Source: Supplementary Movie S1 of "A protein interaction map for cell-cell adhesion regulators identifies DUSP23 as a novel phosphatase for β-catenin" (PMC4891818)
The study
The authors map protein interactions of candidate cell-cell adhesion regulators in MCF10A human mammary epithelial cells, then use siRNA knockdown to test what one of them, the phosphatase DUSP23, does in adhesion and collective migration.

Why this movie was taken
It is one of three time lapses of cells placed on glass coated with purified Fc-E-cadherin (over protein A, then blocked with BSA), so that contact with E-cadherin can be tested on a surface. The label in the frames reads si-DUSP23, dup. 1: cells treated with the first of two siRNA duplexes against DUSP23. The set also includes control siRNA (si-GFP) cells, not shown here. Single panel, phase contrast, 20X objective, 37 °C, 5% CO2; no fluorescent marker. The printed clock runs from 0:00:48 to 22:51:22 (h:min:s), about 25 min per frame over 56 frames. The scale bar has no printed length; the matching figure panel gives 50 µm, so the same value is likely but not certain.

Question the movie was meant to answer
How do cells treated with this DUSP23 siRNA behave on an E-cadherin-coated surface over about a day: do they attach, and does their shape or spread area change?

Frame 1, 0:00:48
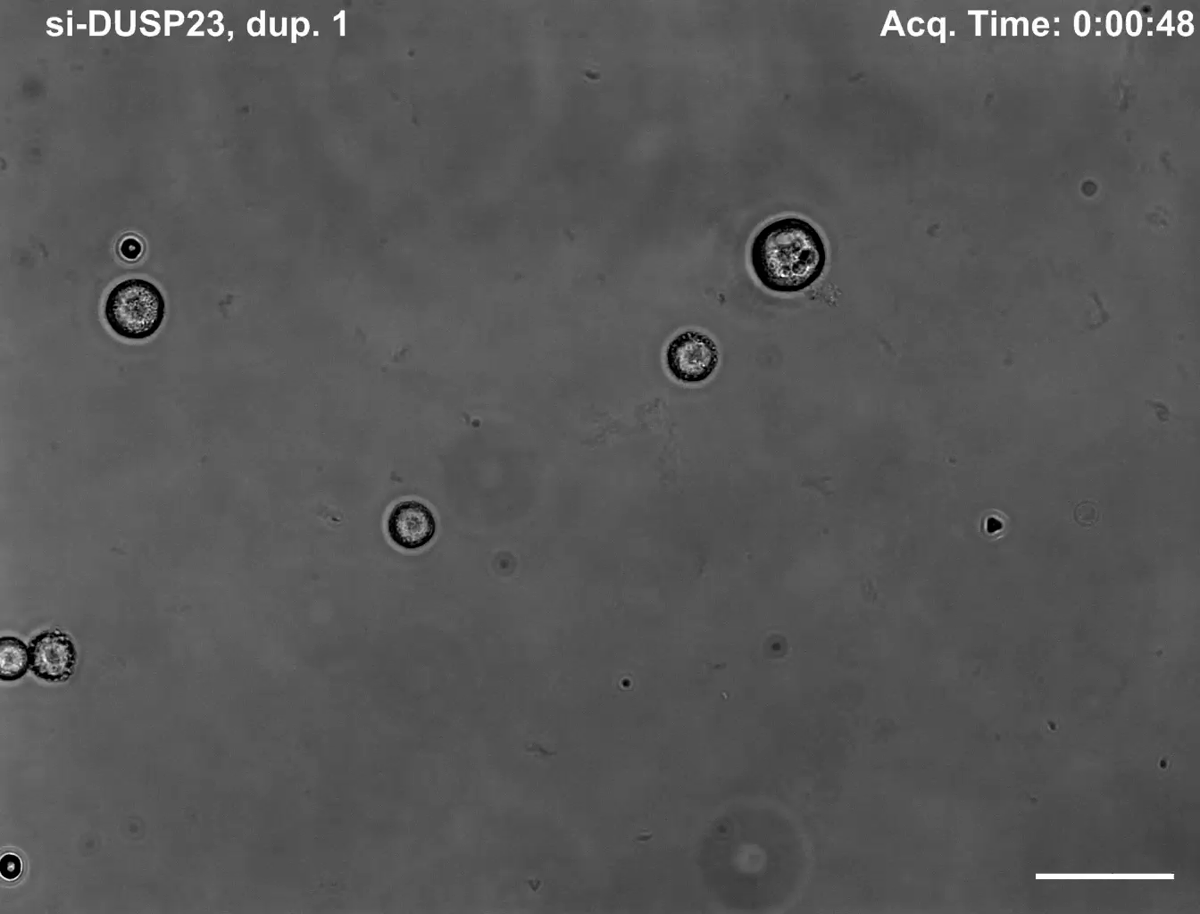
These MCF10A breast epithelial cells have been placed on glass that presents only the outer part of E-cadherin, so the substrate mimics the surface of a neighbouring cell. Normally a cell's own E-cadherin binds its partner across the gap in a calcium-dependent way, and its tail recruits p120-, β- and α-catenin, which couple the bond to actin. In other epithelial cells, this contact triggers Rac- and Arp2/3-driven lamellipodia that spread the cell over the coating, while actomyosin tension loads the bonds. Phosphorylation of catenins tunes this link, so depleting the phosphatase DUSP23 asks whether attachment or spreading depends on it. The BSA block limits integrin adhesion, although cells may secrete their own matrix over a day.

At this start the cells are unspread: cortical tension keeps them nearly spherical, with thick dark rims, halos and no lamellipodia. They are roughly 17–27 µm across if the bar is 50 µm. One still frame cannot show whether they are bound or merely resting. Two cells touch at the edge of the field, one with a knobbly margin that suggests small blebs, and the largest cell contains vacuole-like bodies. The small dense bodies are probably dead cells or fragments. Knockdown itself is not visible here.

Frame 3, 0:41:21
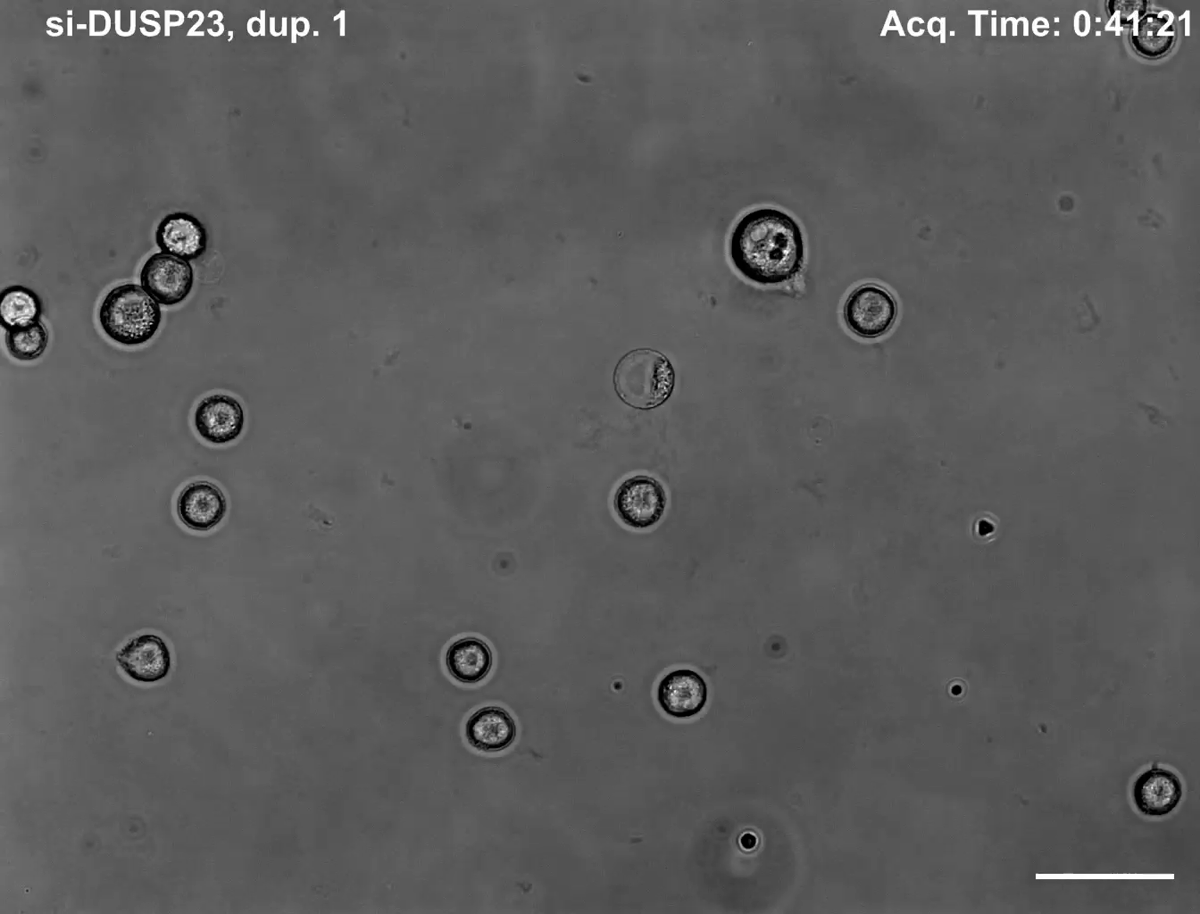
The cells are still arriving from suspension, and few have gained a firm hold on the E-cadherin coating. About 16 intact cells are now in the field, up from six, far too many for division in 40 minutes. Several early cells, including the touching pair, have left their places, so resting on the glass is not yet attachment. The large cell in the left half and the vacuolated cell have hardly moved, which fits early adhesion but could also reflect their weight.

Two cells now form a chain with that stationary large cell; their own cadherins may be pairing, although simple contact would look the same. One newcomer has drawn into a teardrop with a pointed tip, perhaps a local anchor or first protrusion. The others remain round, with no lamellipodia or clear spreading. One swollen, transparent cell has its contents pushed to one side, probably because its membrane has failed. Without the control, slow spreading cannot be assigned to DUSP23 loss.

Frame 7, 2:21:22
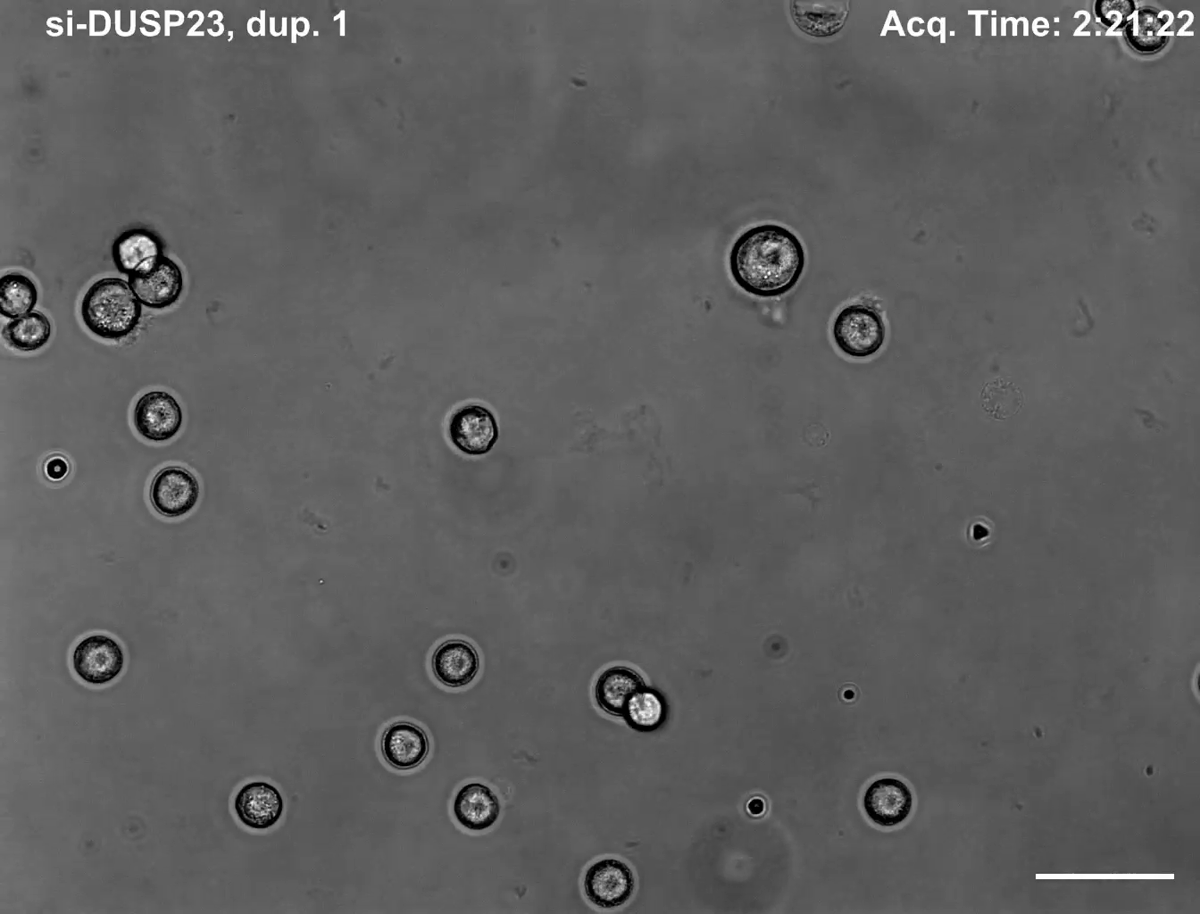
The cells now seem to be gaining a hold on the E-cadherin coating without spreading on it. The lone cell near the centre shifted by tens of micrometres before about 1:41, then stayed almost in place, as did most others. A swollen, see-through cell, probably the earlier damaged one, kept drifting toward the edge of the field, so liquid flow had not simply stopped. Early cadherin binding would fit, but weight or residual integrin adhesion could also hold the cells.

Most cells keep their width and thick dark rims, so cortical tension still outweighs protrusion. The large cell in the chain and a few others show faint ragged fringes, which could be small blebs or early ruffles; none has widened into a stable lamellipodium. The chain has folded into a compact trio, and another pair formed with its brighter cell partly on top, perhaps through cadherin pairing. The teardrop's tip was gone by 1:41, so it was no lasting anchor.

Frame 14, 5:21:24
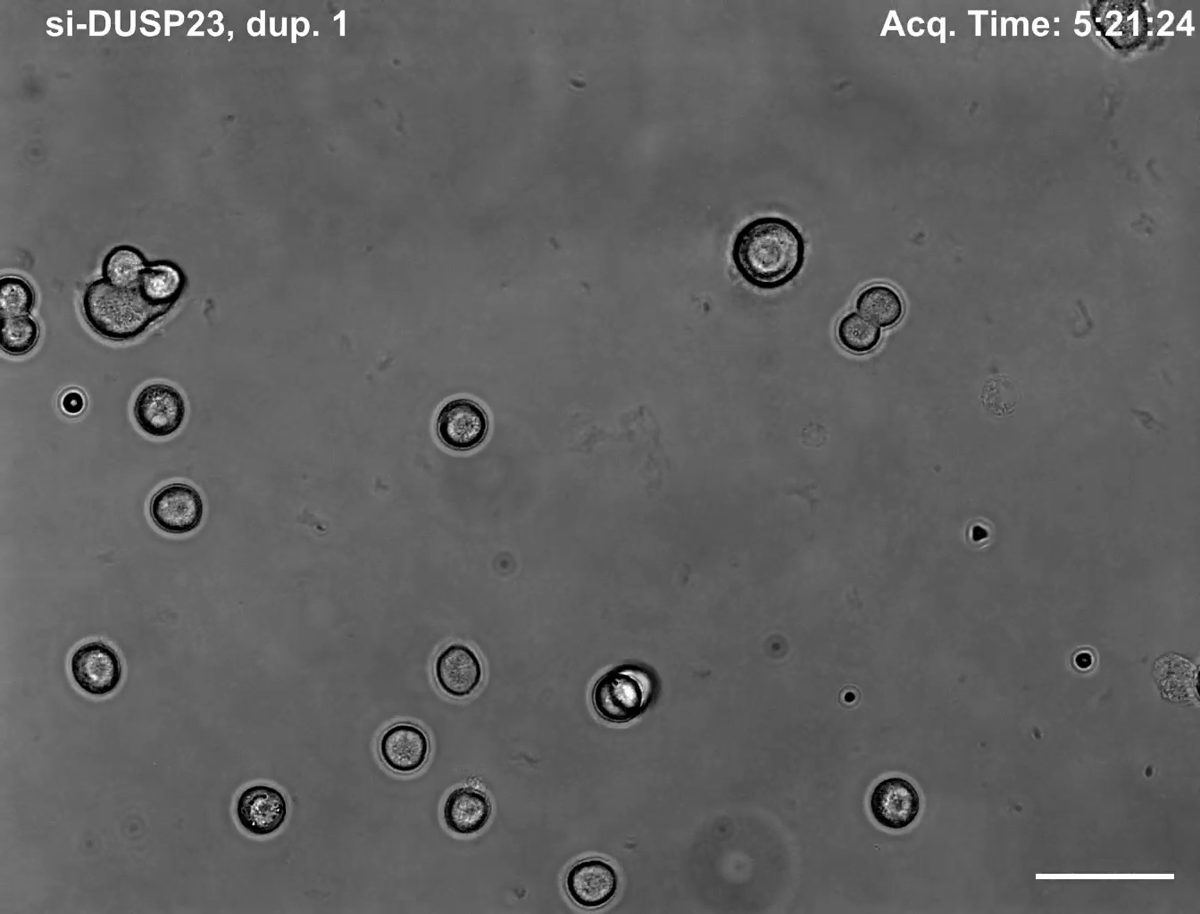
One cell in the trio is now clearly spreading, the first to do so. Its thick rim thinned by 4:31, and by 5:01 the cell had flattened and extended partly under its neighbours, nearly doubling its long axis. Rac- and Arp2/3-driven actin growth probably now outpaces cortical tension, but the cell could be using its neighbours' cadherins or secreted matrix as well as the coating. Earlier spikes on this cell, at 2:51 and 3:21, were short-lived. The trio also reopened into a chain before refolding, so its compact form was not yet a stable junction.

Beside the vacuolated cell, another cell divided: it was single at 4:31, pinched by 5:01, and is now two smaller daughters. Knockdown and poor spreading therefore did not block cytokinesis here.

Most lone cells remain round and nearly in place while a small, probably dead body drifted over 100 µm, supporting weak attachment, although cell weight still counts. A few look briefly oval, without stable lamellipodia.

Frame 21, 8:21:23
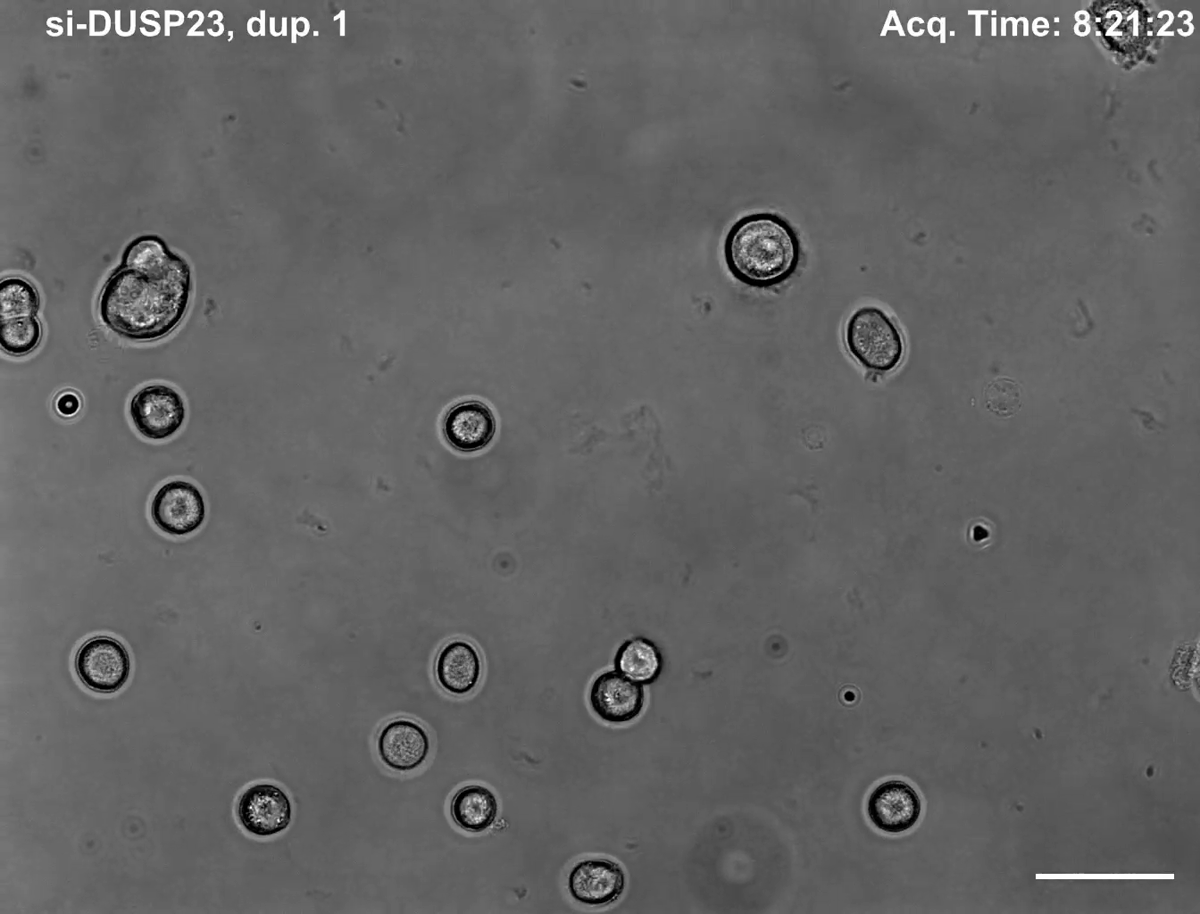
The cells are now investing more in cell–cell contact than in the E-cadherin coating. The trio compacts: its rounded neighbours are drawn against the flattened cell by 6:11, and the group shares one smooth, thick-rimmed outline at 7:21 and 7:51. Cadherin bonds probably lower tension at the contacts while cortical actomyosin tightens the outer surface. A rounded lobe bulges out again by 8:21, so the group still remodels. The spreading I described earlier was therefore probably largely over neighbours, since it left no lasting flat cell on the glass.

Sister cells do the same. The two daughters near the vacuolated cell become one oval by 6:11 and keep a changing waist afterwards. A lone cell at the lower edge swells at 5:41 and divides by 6:11; one daughter spreads as a thin crescent beside its round sister at 6:41–7:01, but by 7:51 both are drawn into one oval with a thick rim. The mother's rounding had perhaps left one daughter a foothold that contact tension then overcame.

At the upper edge of the field a cell extends a tapered, ragged protrusion by 7:01–7:21 and then retracts it, so that protrusion did not hold. Most other lone cells stay round and nearly in place: held or resting, but not spread.

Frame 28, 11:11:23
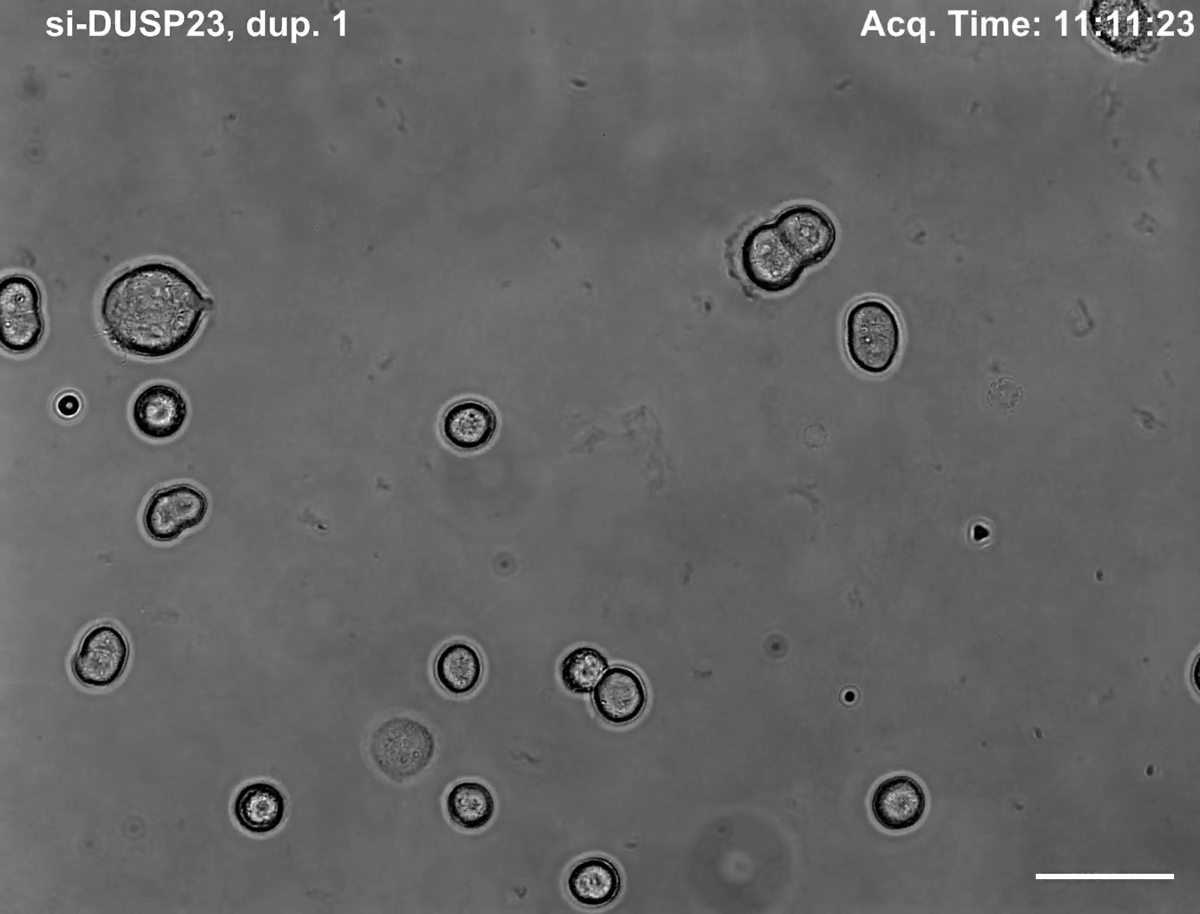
Several cells are dividing while still round, and their daughters are pulling back together instead of spreading. One lone cell, single at 8:41, is two touching spheres by 9:01; by 10:01 they are pressed into a short capsule with a seam, later oval or bean-shaped. A second cell is two barely touching spheres by 9:31, seamed by 10:01. The large vacuolated cell rounds at 10:01, splits into two lobes by 10:21 and nearly separate spheres by 10:41, then flattens its contact by 11:11. The first pair of daughters also shows a seam, which lies at different angles from frame to frame, so these are two compacted sisters that may be turning together. Sister cadherins probably pair while cortical tension rounds the shared outline. By contrast, in the unrelated pair one cell rolls around the other without compacting.

One lone cell does the opposite and spreads by itself. Its thick rim thins by 9:31, and by 10:21–11:11 it is a low disc with nucleoli visible inside, the first lasting flattening on the coated glass. Actin protrusion probably outpaces cortical tension here, with no neighbour touching it, so the foothold is the coating or its own matrix.

The trio absorbs its lobe by 9:01, then grows one small pointed tip, perhaps caught on debris. Ragged fringes beside the large pair are not yet a stable lamellipodium; most others remain round.

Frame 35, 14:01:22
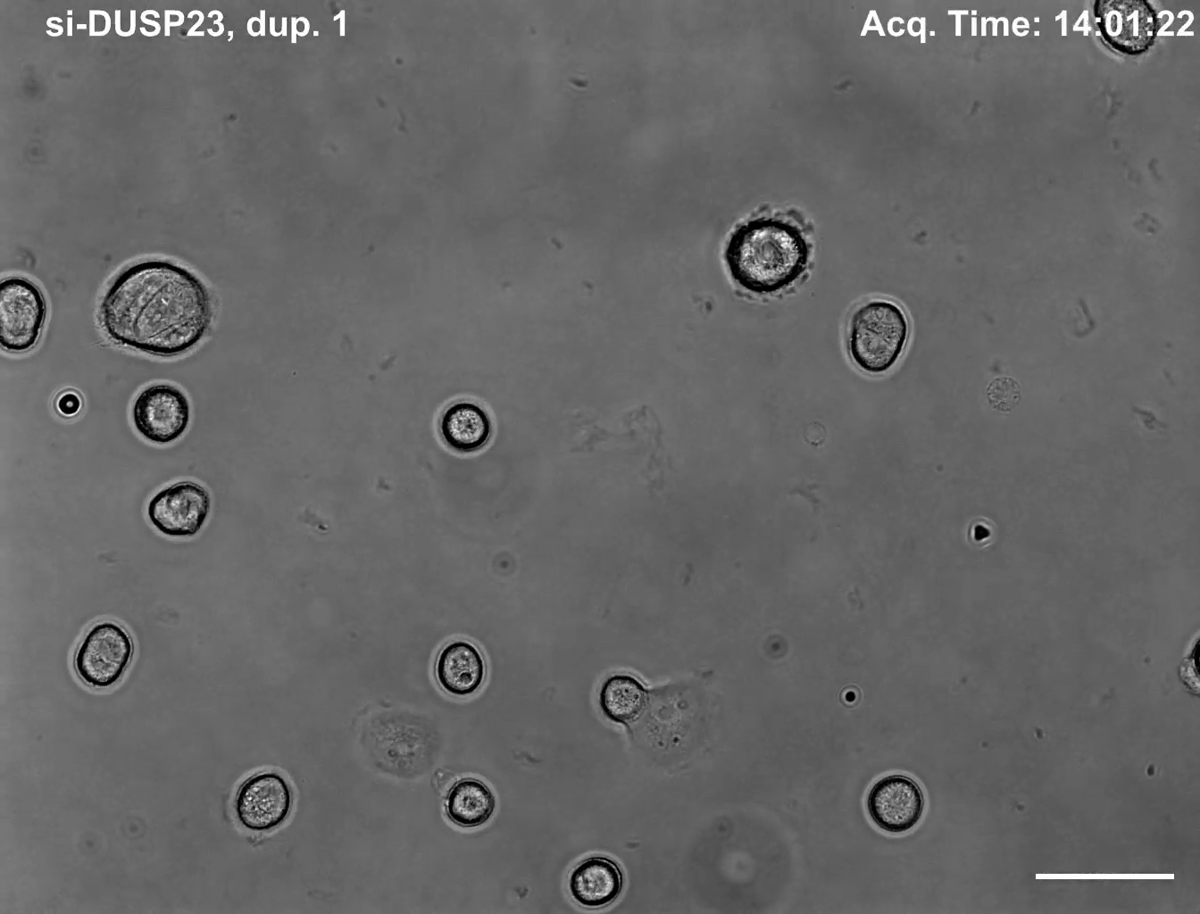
A second cell is now truly flattening, this time in contact with another. In the pair where one cell rolled around the other, the larger partner thins from about 11:11, extends a pointed tip by 12:21, and is a broad, rimless sheet with a ragged edge by 13:41–14:01, its nucleus and nucleoli exposed. The earlier pale cell goes on widening and gains an irregular, ruffled margin, so its spreading lasts. Actin-driven protrusion probably outcompetes cortical tension in these two, but E-cadherin or secreted matrix could be the foothold. The delay of more than nine hours after plating fits a substrate or a cell that has to change first. The round partner moves toward the flattening cell and stays joined through curved edges, suggesting contact under tension.

Elsewhere compaction dominates. The two-lobed vacuolated sisters become oval by 11:41 and nearly spherical by 12:21, later acquiring an encircling fringe, perhaps blebs or short-lived ruffles. The trio loses its tip and shows internal seams under one smooth outline. Most other cells remain round.

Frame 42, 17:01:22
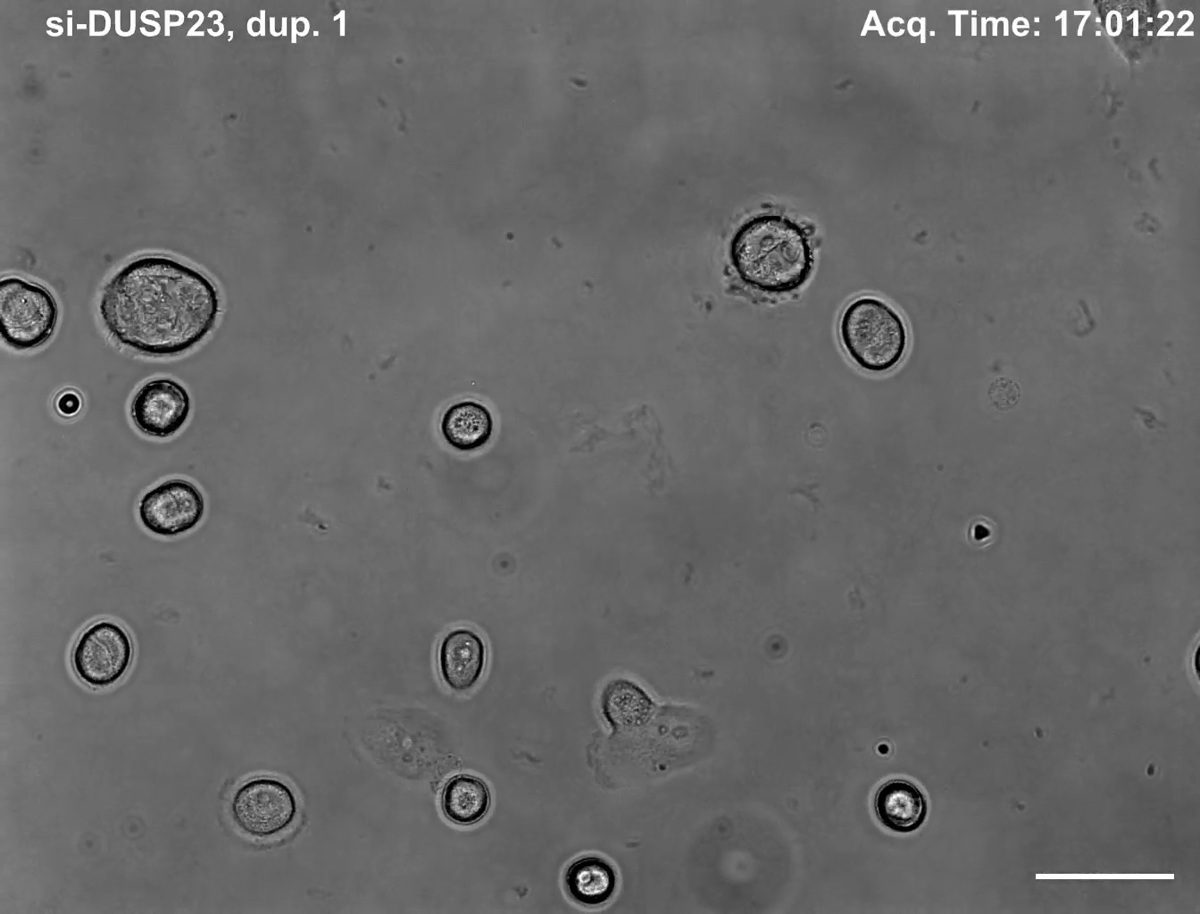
The population is now splitting into a minority of cells that spread and a majority that divide and compact. At the upper edge of the field, a cell that was round through 15:41 is a pale, ragged sheet by 16:11. The broad cell of the pair extends beneath its partner, whose rim thins by 16:41–17:01, so spreading may be passing to it through their contact. The earlier pale cell keeps reshaping its ruffled margin. A lone cell to its side settles lower without becoming a sheet: its outline lengthens from about 19 µm at 13:41 to 23 µm at 16:11, its rim thins, and a faint skirt appears around it. Actin protrusion probably drives these changes, but the late onset leaves room for secreted matrix as well as E-cadherin.

Two more round cells divide: one is two overlapping spheres by 15:01, the other, just below the trio, by 15:41. Their daughters recompact within one to two hours. The daughters partly overlap, perhaps because weak anchorage leaves the division axis free to tilt. Fringes around the vacuolated sisters and the lone central cell come and go, so protrusion starts there without lasting adhesion.

